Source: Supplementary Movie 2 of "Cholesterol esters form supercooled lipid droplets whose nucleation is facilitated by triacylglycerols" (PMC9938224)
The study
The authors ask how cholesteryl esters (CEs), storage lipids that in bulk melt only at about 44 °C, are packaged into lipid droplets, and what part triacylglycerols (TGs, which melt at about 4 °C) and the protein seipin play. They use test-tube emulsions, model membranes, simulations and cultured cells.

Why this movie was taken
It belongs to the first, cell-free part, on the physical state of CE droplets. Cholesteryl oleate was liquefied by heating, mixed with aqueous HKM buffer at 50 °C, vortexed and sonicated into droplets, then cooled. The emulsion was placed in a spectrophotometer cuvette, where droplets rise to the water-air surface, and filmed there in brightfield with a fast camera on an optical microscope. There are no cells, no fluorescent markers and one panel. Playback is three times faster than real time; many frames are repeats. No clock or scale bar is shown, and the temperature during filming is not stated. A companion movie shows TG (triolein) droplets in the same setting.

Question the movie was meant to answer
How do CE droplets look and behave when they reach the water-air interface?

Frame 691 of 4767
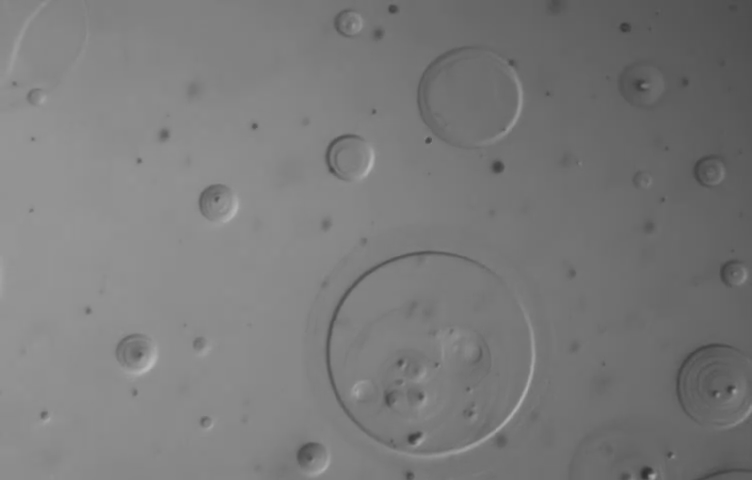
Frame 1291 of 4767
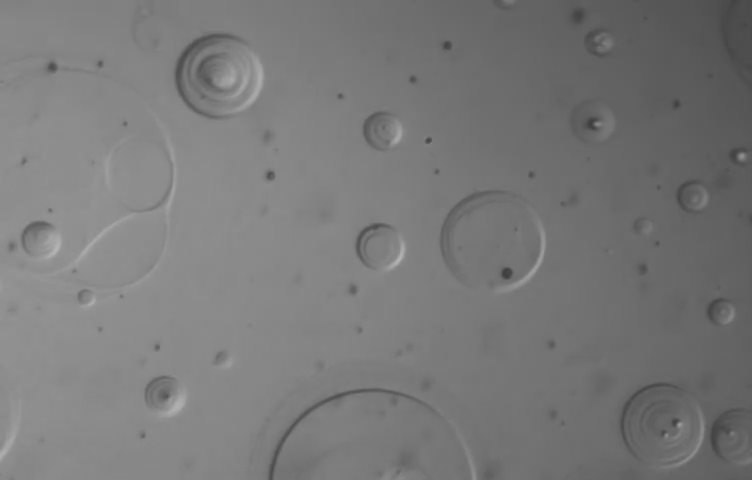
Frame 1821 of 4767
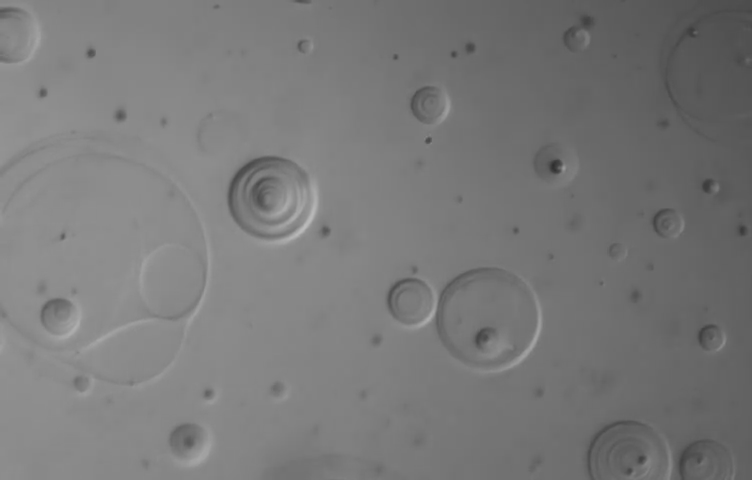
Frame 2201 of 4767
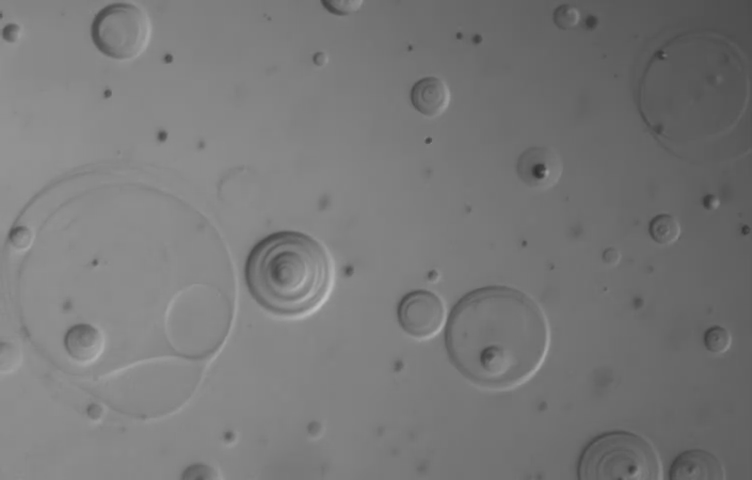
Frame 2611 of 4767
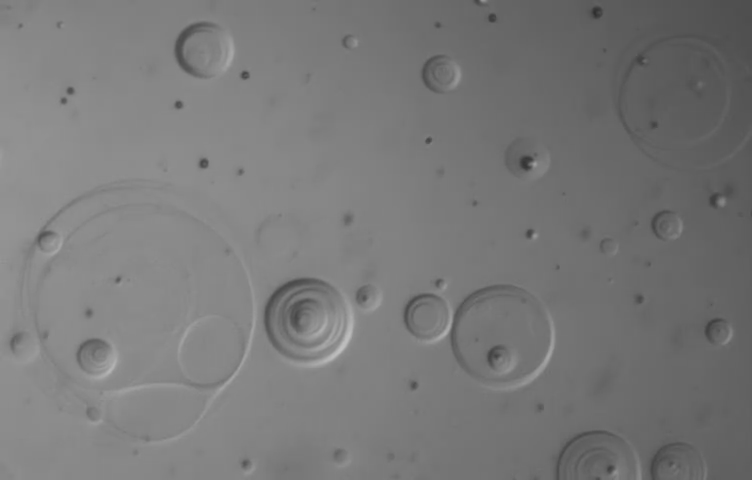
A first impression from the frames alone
A terraced lens loses its rings while other lenses keep theirs. This lens shows clear concentric rings from about 681 through 1361. By 1497 it is a smooth, shaded cap with a diffuse dark centre, and it is still ring-free at 1633-1769. The terraced droplet and the broad ringed pair keep their rings over the same frames. Terraces are therefore not always long-lived. Small dark particles lie next to this lens beforehand, so uptake of one may have remelted or redistributed the steps, or steps may have collapsed into the centre. The notes stress persistence and do not report this loss.

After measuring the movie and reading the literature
Droplet's rings mostly blurred, not shown lost
One floating cholesterol-ester droplet seems to lose its concentric rings, but most other features around it blur in the same moments and some ring contrast can still be recovered, so loss of focus, worsened by video compression, explains it better than a change in the droplet.

The needed tests that could not be run come first: there is no focus record, only every eighth frame was available, and the lens leaves the view before full focus returns. The case rests on shared blur, not on seeing the rings fully come back.

Cholesteryl oleate droplets flatten into lenses at the water surface, and some carry concentric rings. The first reader saw one small lens lose its rings between frames 1361 and 1497 and proposed remelting, particle uptake or collapse of the steps.

The fading is real as an appearance. In this 1 lens, ring-zone texture falls from about 1.9-2.0 to 1.1-1.2, mostly between 1337 and 1409. But the lens is not ring-free: the inner bright ring and the edge keep their radii in all 6 later windows, while a weak pair between them is resolved in only 2 of 6. Some arcs return at frame 2001, a periodic sharpness refresh.

Other features blur too. In the same quarter of the field, 9 of 12 image patches lose more than 15% of their contrast, 6 of 9 without the target itself; in two earlier intervals of the same length none do (0 of 9, 0 of 10). Field-wide it is 46 of 88, against 14 of 79 and 9 of 82. Simulated blur of the earlier image reproduces the later ring profile in 5 of 6 windows. One other ringed lens, the terraced droplet, gains detail meanwhile.

Some results go the other way. One blur window fits only at 0.85. The nearby small lens blurs less than the target, and a speck that wetted the surface does not blur. The sharpening elsewhere does not exceed the null, and a small control lens I had counted as sharpening is flat once a dust spot is masked. So shared blur is seen; whether focus drift, surface height or tilt caused it is untested.

Particle uptake is not supported: 2 of 2 neighbouring specks stay outside the lens and it does not grow.

The source paper shows rings in CE but not TG lenses and reports no ring loss. Ring loss appeared in 0 of 2 companion movies, viewed as overviews. In the nearest opened outside paper, PMC4725769, rings reshape in heated, sublimating smectic films, a different setting.

I conclude that this is a defocus artefact worsened by compression (about 90%). Real relaxation of the weakest rings remains possible (about 7%), but this single lens cannot show it.

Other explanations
Real smoothing or collapse of steps in this lens: about 7%. It does not explain 6 of 9 non-target lower-left patches blurring, but could coexist; the 12/14 px pair is unresolved in 4 of 6 windows.
Particle uptake with remelting: about 1%. 2 of 2 neighbouring specks stay outside and the radius does not grow. Temperature was not recorded.
Compression alone: about 2%. Refreshes restore some contrast, but the fall persists across several refreshes. 
Tracking error: excluded by eye in the cropped frames.

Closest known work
Nearest opened: PMC9938224 (source): the same rings, described without time course. PMC4725769 (opened, keyword passages): concentric rings truly reshape in smectic A films sublimating at 130-190 C on a substrate; different material, heating and mass loss. Abstracts only: PMC9607156 (sterol-ester liquid-crystalline droplets, simulation), PMC8476617 (droplets on smectic bubbles). Five searches returned no report of ring loss in CE lenses; that is a limited search. What is left as new: nothing established.

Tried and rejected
Withdrawn: sharpening of the small control lens (ratio 1.33, correlation -0.85), caused by fixed dust in its window. Terraced droplet core contrast at a fixed pixel was too noisy. The two right-edge ringed lenses show no consistent trend (correlations 0.00 and -0.49). The broad ringed lens dips slightly (2.07 to 1.72) before leaving the frame, so it is a partial case of fading, not a clean control. First patch count (132 patches) included duplicates and low-contrast patches, and its summary was cut off; a check replaces it. Whole-image best-fit blur is dominated by shading; the ring-profile fit is preferred. Amplitude 1.5-1.8 in a check includes core and edge, so a check was run without them.

